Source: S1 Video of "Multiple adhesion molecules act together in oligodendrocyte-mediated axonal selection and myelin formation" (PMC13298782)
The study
The authors disrupt the myelin-associated adhesion molecules Mag, Cadm4 and Cntn1b, singly and in combination, in zebrafish, and test what they do in oligodendrocytes' choice of axons and in myelin formation.

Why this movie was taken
It is part of the basic description of where adhesion proteins sit during myelination; no knockout is indicated. It shows the spinal cord of a living, anaesthetised larva at 3 days post fertilization. Tg(sox10:mRFP) (magenta) labels oligodendrocyte lineage cells and myelin sheaths. Caspr-EYFP (yellow; labelled caspr-YFP), an axonal adhesion protein fused to EYFP, is expressed in neurons by huC:Gal4; UAS:caspr-EYFP injection, so not every axon need carry it. Confocal stacks were taken every 30 min. The first frame shows magenta alone at 00:00 h and the last shows both colours at 03:30 h; with 24 frames, the same period is probably replayed in different channel views, so the clock may restart (not stated). Scale bar 5 µm.

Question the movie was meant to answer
Where is Caspr-EYFP relative to the myelin sheaths, and does its distribution change over time?

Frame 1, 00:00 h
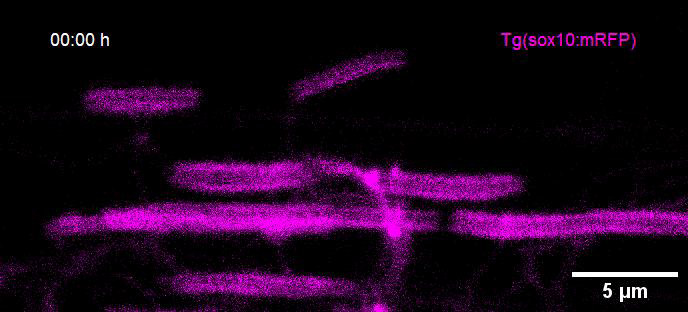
Oligodendrocytes in this 3-day-old spinal cord are in early myelination, wrapping short stretches of axon while still connected to them by thin processes. Membrane-targeted RFP marks the glial side only: several separate sheaths run parallel, from about 5 µm to well over 10 µm long, and one shows brighter margins around a paler core, as expected of a membrane tube around an unlabelled axon. A bright, branching process reaches at least two neighbouring sheaths, so one oligodendrocyte probably supplies several segments, though its cell body is not visible. Two sheaths lie end to end with a gap under 1 µm, perhaps on the same axon and at a future node of Ranvier; RFP alone cannot show that.

Each sheath normally grows by wrapping around the axon and lengthening along it. In other work, axonal Caspr pairs with contactin and binds glial neurofascin-155, and this complex gathers at paranodes, where the sheath's edge loops anchor beside the node. Caspr-EYFP, not displayed yet, will test whether the axonal protein is spread evenly, lies under the sheaths or collects at their ends, and whether it shifts over hours. Unlabelled axons will be uninformative, because expression is mosaic. No knockout is indicated, so this should represent ordinary myelination.

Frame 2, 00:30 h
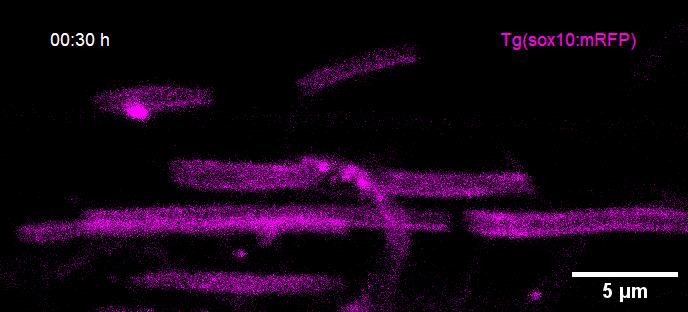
The oligodendrocytes are still lengthening some sheaths, and unevenly. The long central sheath's thin far tip has advanced about 1.4 µm and the thicker part behind it about 0.8 µm. Its opposite end, the sheath across the gap and the far end of the upper right-hand sheath all moved about 0.6 µm the same way, so that movement is probably local tissue shift rather than growth. It is not shared by the whole field, because the outer end of the upper left sheath stayed put. The short sheath below the central one has gained about 1 µm overall, mostly by extending at one end. The uppermost right sheath lengthened from about 5.4 to 5.8 µm, its far end advancing while its near end hardly moved. Growth at the edges fits a glial tongue advancing along the axon, perhaps driven by actin remodelling and added membrane.

The branching process has also changed: its large bright swellings gave way to several smaller puncta near the upper sheath, and a new bright spot sits on the uppermost short sheath. These are probably vesicles or membrane folds in transit, though 30-minute sampling cannot track them individually. The gap between the end-to-end sheaths persists, at about 1 µm, so the possible node site has not been closed. Caspr-EYFP is still not displayed.

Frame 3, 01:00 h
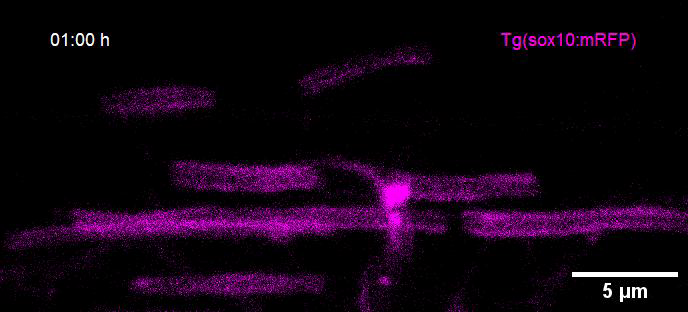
The oligodendrocytes are remodelling these sheaths rather than only lengthening them. The long central sheath extends about another 0.5 µm at its far end, while its end at the possible node stays nearly still and the gap stays under 1 µm. The short sheath below has drawn back by about 1 µm at one end, so its earlier gain was not lasting growth. Young sheaths are known to extend and retract before stabilising, though a small focus shift could contribute.

The branching process has lost its row of puncta near the upper sheath and now carries a saturated swelling about 1 µm across, with a smaller one just below. This is probably membrane or vesicles gathering at a branch point, though the puncta cannot be shown to have merged. A thin strand arches from there to the upper left sheath, strengthening the case that one cell supplies several sheaths. The bright spot on the uppermost short sheath has gone, so it was transient.

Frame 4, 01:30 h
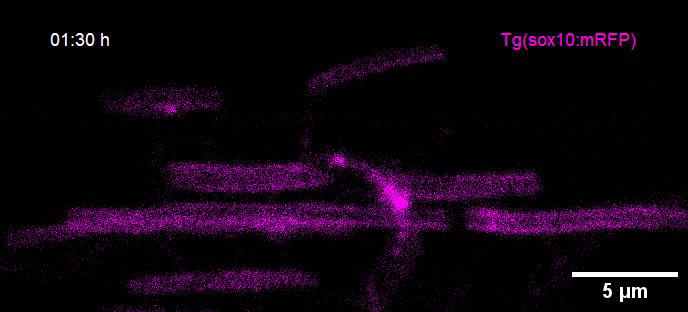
The oligodendrocyte is redistributing membrane along its branching process while several sheaths keep growing slowly. The large swelling has become a streak pointing up along the arching strand, the smaller swelling below it has gone, and a new spot about 0.7 µm wide sits on the strand close to the upper left sheath. That sheath's nearby end has advanced about 0.4 µm into a tapered tip, and its far end has moved outward by up to 0.3 µm. Membrane or vesicles may be travelling along the strand to feed this growth, but with 30-minute sampling the spot cannot be traced to the swelling.

The fine process hanging from the near end of the uppermost right sheath, faintly visible since the start, now carries a bead just above the strand. This suggests that membrane moves along it too and that this cell may supply that sheath, though contact is not resolved. That sheath lengthens again, to about 6.7 µm, by advancing its far end.

The long central sheath's thick part gains about 0.4 µm at its far end, and the possible node gap remains about 1 µm, so its flanking ends look stable for now. A spot has appeared on the uppermost left sheath, so such foci recur.

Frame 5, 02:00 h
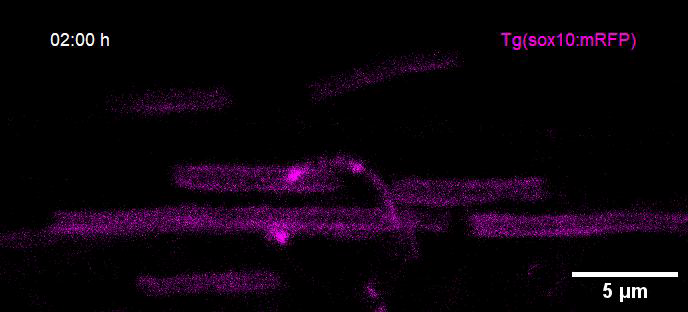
The oligodendrocyte has slimmed its branching process and now carries bright membrane on or beside its sheaths. The large streak is gone, leaving a strand about 0.5 µm wide that arches to the upper left sheath. One focus sits on the arch, another overlies that sheath, and a third has brightened at the lower edge of the long central sheath, where there was only a faint bulge. This fits membrane or vesicles being delivered along the process, but retrieval or moving folds would look similar.

The largest change is on the long central sheath. Its thick part used to stop over 4 µm short of the possible node, leaving only a thin strip beyond; it now reaches past the strand, about 3 µm closer to the gap, while the thin strip's end stays put. Probably further membrane has spread over a stretch already contacted by a thin layer, though this is fast for sheath growth and a neighbouring process lying alongside would look similar. The far end gains about 0.5 µm, continuing its slow advance.

The short sheath below falls from about 9 to 7 µm, mostly by losing one end; this looks like further retraction, though dimming or a focus shift may exaggerate it. The uppermost right sheath lengthens to about 7 µm. The possible node gap stays about 1 µm. The bead below the uppermost right sheath has gone, leaving at most a trace of its process; with RFP fading, this does not weaken the suggested link much.

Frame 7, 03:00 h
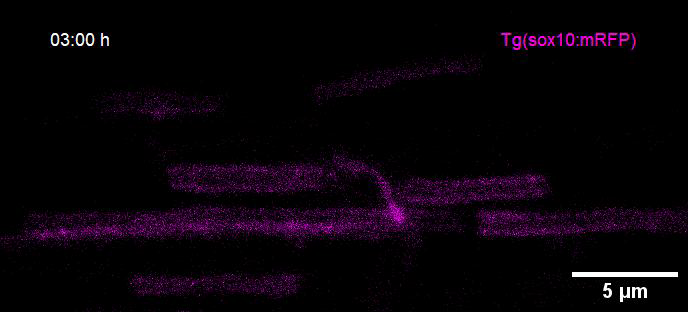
The oligodendrocyte keeps reshaping its sheaths while clearing most of its bright membrane. The long central sheath gains a little over 1 µm at its far end, mostly in the last half hour, and the uppermost right sheath lengthens by about half a micrometre to 7.5 µm, the steadiest growth in the field. The short sheath below regained about 1 µm by 02:30 h and kept it, so its earlier shortening was either reversible or partly loss of focus or dimming.

Both ends flanking the possible node moved the same way by about half a micrometre, leaving the gap under 1 µm: tissue shift or coordinated movement, but not closure.

The foci on the upper left sheath and at the arch crest are gone, the one on the central sheath has shrunk to a faint nub, and a new one marks where the strand meets that sheath. Such turnover fits transient membrane cargo or folds, with direction unknown. The upper left sheath's tapered tip is now blunt, with the strand beside it. Its end has not returned to where it was before the taper formed, so part of that advance was probably sheath growth, although the overlying strand blurs the edge.

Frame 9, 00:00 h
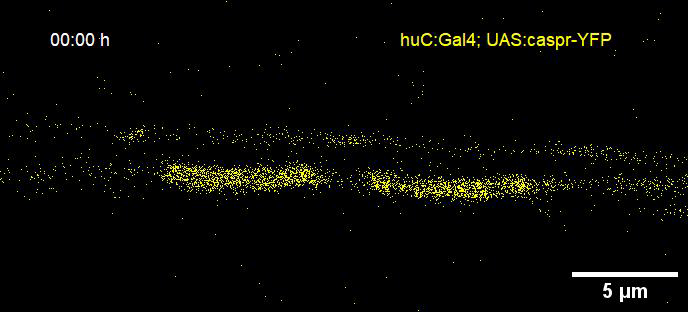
Caspr-EYFP is concentrated in one axon along two stretches of about 7 µm each. They match the upper left sheath and its right-hand neighbour in place and length, as closely as separate channels allow. The clock has restarted, so this is a second view of the start, not a biological change. Signal drops sharply between the stretches and continues at roughly an eighth to a quarter of their level beyond them, suggesting that both sheaths share an axon and that glial contact retains or recruits Caspr, probably through contactin and a glial partner. Caspr fills each stretch, with no measurable excess at the ends, so it is not confined to paranodes here; overexpression could broaden it.

A second axon just above carries faint, patchy Caspr with no matching sheath, so it is probably bare there. The long central sheath shows little Caspr, so its axon is probably non-expressing and the possible node remains untested.

Before the restart, at 03:30 h, a bright focus about 1 µm wide appeared on the central sheath as the one at the strand's base faded, continuing membrane turnover.

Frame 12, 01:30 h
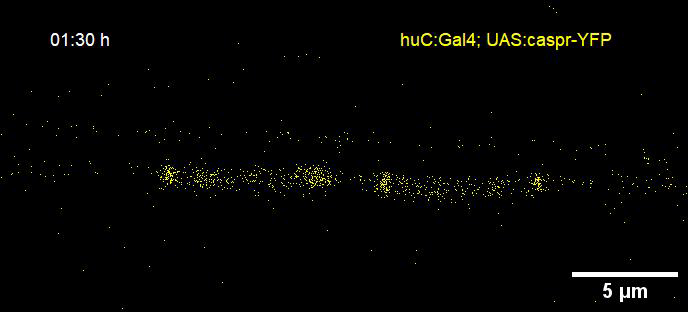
The axon now holds Caspr-EYFP preferentially at the ends of both sheathed stretches, the pattern expected as paranodal junctions form; neuronal Caspr-YFP is known to reach paranodes in zebrafish (PMC6805957). Four end foci, each under about 1 µm long except one broader inner end, stand out by 00:30 h and persist, while signal between them keeps thinning. Each end is now about twice as dense as the internode, whereas at the start they were equal.

The internodes have lost about three quarters of their signal, but the apparently bare axon above has lost about four fifths. Internodal thinning therefore needs no special removal of Caspr; bleaching, lost focus or the display threshold could explain it. The ends keep more than half their signal over the same time, which uniform fading cannot explain. Caspr-contactin complexes there are probably anchored by glial neurofascin and may be topped up as signal is lost elsewhere, but the ends do not gain absolute signal, so migration is unproven.

The right-hand pair of foci shifted outward together by up to half a micrometre, mostly by 01:00 h, without changing spacing much. The inner foci remain about 3 µm apart, resembling two heminodes rather than a mature node.

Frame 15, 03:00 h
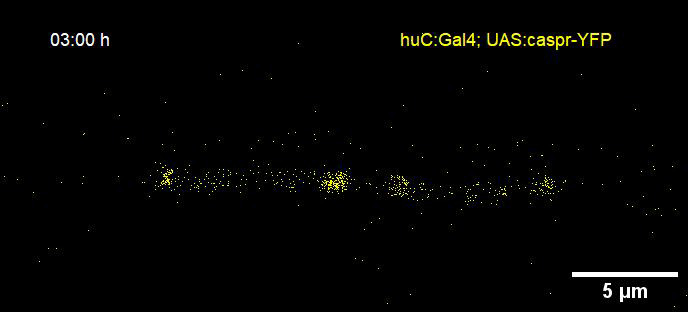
The axon now holds most of its remaining Caspr-EYFP at the four sheath ends, and the left sheath appears to be growing toward its neighbour. The left stretch's outer focus ends within about 0.2 µm of its place, after a brief outward shift, while its inner focus moves about 1 µm away, mostly by 02:00 h. The right-hand pair shifts the same way by about half a micrometre with little change in spacing, which suggests tissue drift or a sheath being displaced. The inner foci therefore approach only slightly, from about 3.3 to 3.0 µm, still two heminodes.

The left inner focus also tightens from about 1.5 to 1.1 µm and gains roughly a third in signal, while the internodes, the axon above and the right-hand foci fade. This favours local Caspr accumulation over bleaching alone. Probably the advancing glial edge carries or captures Caspr-contactin complexes laterally; selective retention or new delivery would look similar. Its displacement also supports real elongation of the left sheath.

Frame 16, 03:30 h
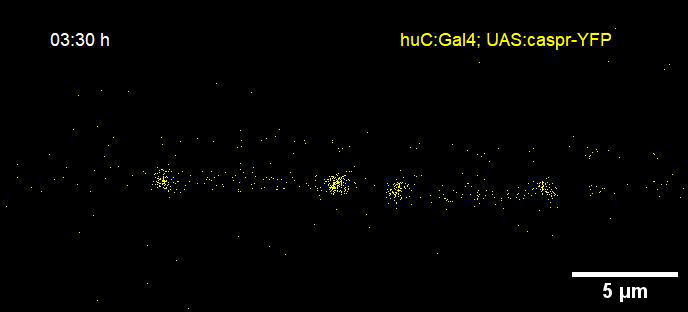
The axon keeps its Caspr-EYFP at the four presumed sheath ends, and the heminode at the near end of the right-hand sheath now looks better defined. Its focus changes from a loose patch about 1 µm wide into a denser core with less signal trailing into the internode, while the left inner focus stays compact. The weak signal between the two has almost gone. Probably Caspr-contactin complexes are being held by glial neurofascin at both facing edges, while unanchored protein is lost or moves away, though one noisy interval cannot separate these.

The inner foci are about 2.8 µm apart, against 3.1 µm before; a change this small could be noise, so it is at most slow convergence, and no mature node has formed. Both internodes stay sparse, and the apparently bare axon above shows only faint scatter without paired foci, consistent with clustering needing glial contact. The recovery of the right inner focus means its earlier fading was probably partly focus or noise, which weakens my contrast with the left one.

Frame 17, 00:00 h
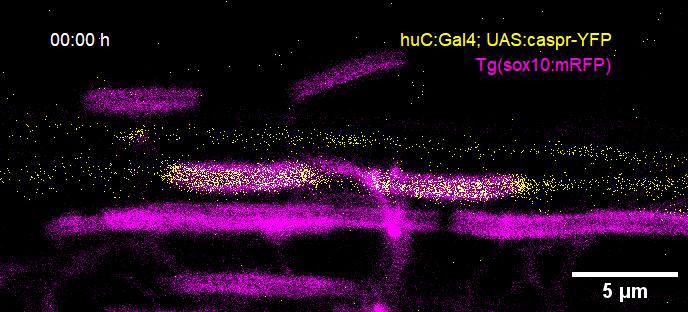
Seen together, axon and glia confirm that Caspr-EYFP is concentrated where oligodendrocytes wrap this axon. This is the starting time point replayed with both channels, so the fuller internodes are not a recovery. Caspr fills the core of both neighbouring sheaths, flanked by RFP-rich margins, and falls sharply beyond them. At their ends it is strong where RFP is thin, and at the left sheath's inner end it trails up to about 1 µm past the thick membrane. Probably contactin-bound Caspr gathers at or just ahead of the thin glial edge, though faint RFP could hide contact there.

The axon above carries weak Caspr and almost no RFP, supporting its reading as bare, apart from one patch beside a faint RFP speck that may be a glial contact. The long central sheath lacks Caspr, as expected on a non-expressing axon. The arching strand also crosses the right-hand sheath's near end, so it may supply that sheath too, not only the left one as I suggested.

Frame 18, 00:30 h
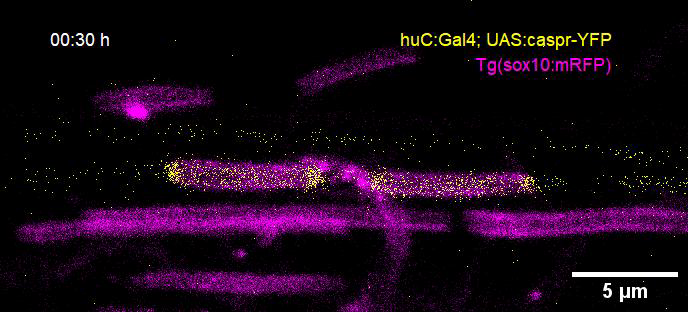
The axon is now concentrating Caspr-EYFP at the ends of both wrapped stretches, and with both channels shown, all four foci lie at the sheath tips, although arching glial membrane overlies the inner ones. This half hour holds the main change from filled to end-weighted. The internodes lose about 60% of their signal, as does the bare axon above, whereas the four ends together lose less than a fifth. Much of the internodal thinning could therefore be bleaching or display threshold. What sets the ends apart is that they hold Caspr, probably because edge contact anchors Caspr-contactin complexes or new protein arrives there. The trail beyond the left sheath's inner end thins too, but no faster than the bare axon, so clearance from it is not shown.

The oligodendrocyte's RFP puncta lie on the arching strand between the facing heminodes and lack matching Caspr, so they are probably glial membrane or vesicles rather than junctions. The strand now passes just beside the right-hand focus, leaving its supply of that sheath unresolved.

On the bare axon, the Caspr patch and neighbouring RFP speck disappear together, which fits a brief contact but could be noise or focus.

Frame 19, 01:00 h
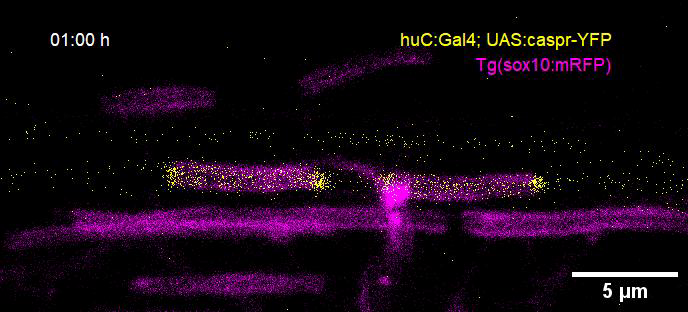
The axon keeps its Caspr-EYFP at the sheath ends, and with both channels shown the left sheath's inner focus now straddles the glial edge, its dense core reaching roughly half a micrometre beyond the thick RFP. The focus probably marks a thin leading lip of glia that RFP barely shows, though Caspr just ahead of contact would look the same. The right-hand foci have both moved about half a micrometre away from their neighbour, while the ends at the possible node below hardly move. Uniform tissue drift, which I suggested, therefore cannot explain it; that sheath was probably displaced locally or remodelled at both ends.

The oligodendrocyte's arch has lost its RFP puncta, and the saturated swelling lies against the right-hand sheath's near end, strengthening possible supply there. Caspr is not enriched in the swelling, so it is probably a glial membrane store rather than a junction; its saturation may hide part of the adjacent, apparently smaller focus.

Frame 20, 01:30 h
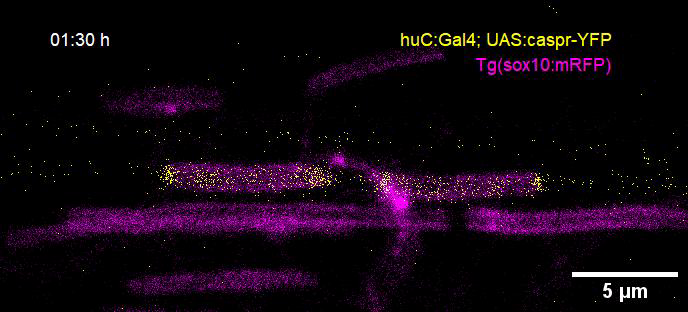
The left sheath's glial membrane has caught up with the Caspr-EYFP at its inner end. RFP advances about 0.4 µm toward the neighbouring sheath, while the forward limit of Caspr barely moves, so the focus that projected past the bright glia now lies almost wholly over RFP. This supports a thin leading lip that has since thickened, or Caspr gathering just ahead of contact; it also makes the tapered tip I saw in RFP alone more likely to be real sheath growth. The focus meanwhile loosens from about 1 to 1.5 µm, spreading back under the sheath, so its anchoring is probably still labile, though noise may contribute.

The oligodendrocyte's swelling shrinks to a streak beside the right-hand sheath, whose near Caspr focus stays in place and stands out better, so the swelling was probably masking it. The new RFP spot on the arch, just above the left sheath's tip, lacks matching Caspr, again suggesting glial membrane rather than a junction. The right-hand foci hold position, so that sheath's earlier displacement has paused.

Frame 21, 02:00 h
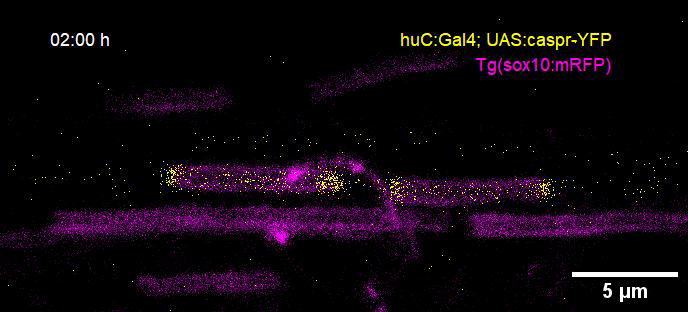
The axon regathers Caspr-EYFP at the left sheath's inner end: the focus tightens from about 1.5 to 1.2 µm, grows denser and moves about 0.7 µm toward the neighbouring sheath. The glial edge advances with it by roughly 0.4 µm, so the earlier catch-up has lasted and the sheath is probably growing. The focus now straddles the tapering RFP margin, reaching about half a micrometre past the brightest membrane but no farther than faint RFP does. Caspr-contactin complexes are therefore probably held under the thinning glial edge; capture just ahead of contact remains possible within the blur.

The right-hand foci shift the same way by 0.3 to 0.6 µm but the left outer one by less than 0.2 µm, so shared displacement explains only part of the inner focus's movement, and the left pair spreads by about half a micrometre. The inner foci stay about 3 µm apart.

The oligodendrocyte's swelling has cleared, exposing a compact Caspr focus at the right-hand sheath's tip, which supports masking. A new RFP focus overlies the left sheath more than 1 µm behind its end, without matching Caspr. Glial membrane turnover and Caspr clustering therefore appear spatially separate.

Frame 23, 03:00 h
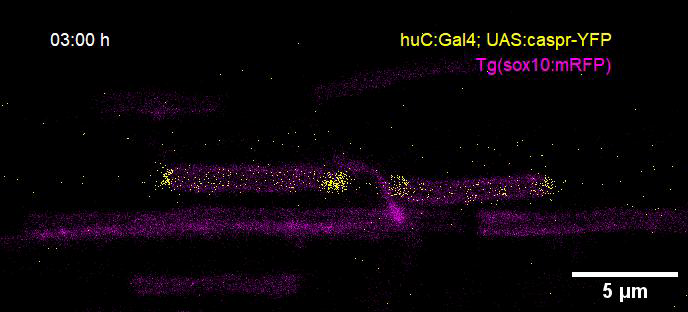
The left sheath and the Caspr-EYFP at its ends have become about 0.6 µm longer. By 02:30 h the outer focus moves back outward by roughly 0.4 µm, as does the RFP edge there, while the inner focus keeps its earlier advance and later gains slightly more. Simple drift would move both ends alike, and stretching of the tissue would also widen the right-hand pair, which stays near 7 µm. So the sheath probably extended, with its Caspr clusters following its edges. The inner foci remain about 3 µm apart, still two heminodes.

The inner focus stays on the tapering glial margin. By 03:00 h it reaches about 1 µm past the brightest RFP, but a faint RFP fringe extends as far, so Caspr held under a thin glial lip is likelier than Caspr ahead of contact. The right-hand foci are fainter than the left inner one.

The oligodendrocyte's foci on the left sheath and arch give way by 03:00 h to a swelling at the strand's base, away from Caspr, again suggesting membrane turnover distinct from junction assembly. The long central sheath extends over 1 µm, mostly in the second half hour, beside a still-open gap.

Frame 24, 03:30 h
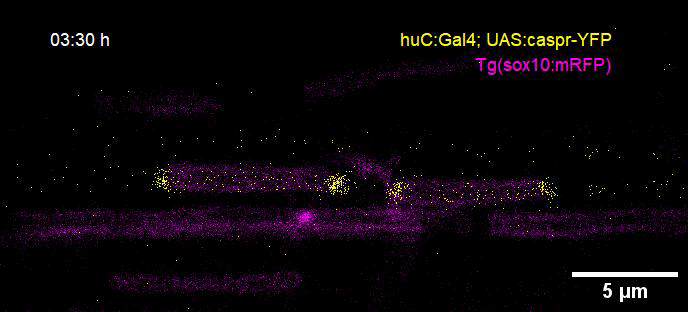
The axon ends the series with Caspr-EYFP held at all four sheath ends, while the right-hand sheath's near end becomes better defined. Its Caspr focus gains a dense core and now overlies RFP continuous with the oligodendrocyte's strand, strengthening possible supply of that sheath, although overlap in depth would look similar. At the left sheath, the inner Caspr focus is centred where RFP falls to about half and ends with its faint fringe, consistent with a thinning glial edge. The facing foci remain about 2.8 µm apart, so no mature node has formed. Over 3.5 h, Caspr thus shifts from filling internodes to marking their edges. The ends keep about half their starting signal; the internodes fade at least as much as the bare axon, to roughly a tenth or less. Contactin-dependent anchoring or local replenishment at the edges probably explains the contrast, while bleaching may explain most of the internodal loss.

The oligodendrocyte's basal swelling disappears as a focus about 1 µm wide appears on the long central sheath, over 4 µm away; transport is possible but untraceable. Its lack of Caspr is uninformative because that axon probably does not express it. The short sheath below extends about 0.9 µm at one end, so remodelling continues. The ends on both sides of the possible node have moved the same way by about half a micrometre, leaving the gap near 1 µm.

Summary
Oligodendrocytes wrap axons in separate sheaths whose edges keep moving, while the axon's Caspr-EYFP comes to mark those edges. At 00:00 h Caspr filled two neighbouring wrapped stretches of one axon, no denser at the ends than between them. By 00:30 h it was weighted to their four ends, about twofold, and the contrast grew to severalfold by 03:30 h. The internodes faded at least as much as an unwrapped axon nearby, to roughly a tenth or less, whereas the ends kept about half their signal. Probably glial neurofascin anchors Caspr-contactin complexes at the edges, as known from other work, with or without fresh supply.

The left sheath's Caspr foci spread from about 6.8 µm apart at 01:00 h to 8.2 µm at 03:30 h, so that sheath grew; the right-hand pair held near 7 µm, which argues against stretched tissue. The facing foci remained almost 3 µm apart, as two heminodes. The long central sheath extended its thick part by about 4 µm at its far end over the series, and the uppermost right sheath grew steadily from about 5.4 to 8.2 µm. Membrane foci came and went along the oligodendrocyte's branching process, probably as cargo or folds, with direction of transport unknown.

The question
The movie answers partly. Caspr-EYFP lies under the two sheaths and, from 00:30 h, mainly at their ends; the two-channel frames show this clearly, best at 01:00 h and 03:30 h. The distribution does change: the two-channel 00:00 h view shows filled stretches, the 00:30 h view end-weighted ones, and by 03:00 h in the Caspr view the internodes are sparse. As the left sheath lengthened, its end foci moved apart with it.

It remains unclear whether Caspr migrates to the ends, arrives there anew or is simply retained. Internodal loss needs no removal of protein, because the bare axon fades as steeply, probably through bleaching. Uniform fading cannot explain why the ends hold their signal, nor why the left inner focus gained about a third between 01:30 h and 03:00 h. Only one axon with two sheaths is informative, and overexpression may broaden the early pattern.

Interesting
1. Each end focus that can be judged is centred within a few tenths of a micrometre of where RFP falls to half. At the left sheath's inner end Caspr reaches up to 1 µm past the brightest RFP, but a faint RFP fringe reaches about as far. Caspr probably marks the thinning glial edge rather than axon ahead of it. Moderately sure, given blur. Test with brighter membrane label, super-resolution or correlative electron microscopy.

2. The thick part of the central sheath advanced about 3 µm toward the possible node between 01:30 h and 02:00 h, over a stretch already covered by a thin strip, while the gap stayed about 1 µm. Later membrane may follow a thin pioneer layer. Confident of the change, unsure whether it is wrapping or a neighbouring process. Test with faster imaging of singly labelled cells.

3. The short sheath below the central one may slide: by 03:30 h one end lies nearly 3 µm farther out and the other has retreated 2 to 2.5 µm, leaving length similar. Coupled extension and retraction could reposition sheaths and future nodes. Low to moderate confidence, given dimming and focus. Test with faster volumetric imaging and axonal landmarks.

4. RFP foci about 1 µm wide appear and vanish within an hour, without matching Caspr on the labelled axon. They could be membrane delivery, retrieval or folds. In other work, VAMP2/3-driven exocytosis delivers membrane and adhesion proteins to sheaths and paranodes (PMC9508103). Confident of turnover, not identity. Test with vesicle markers, second-scale imaging and exocytosis or endocytosis blockade.

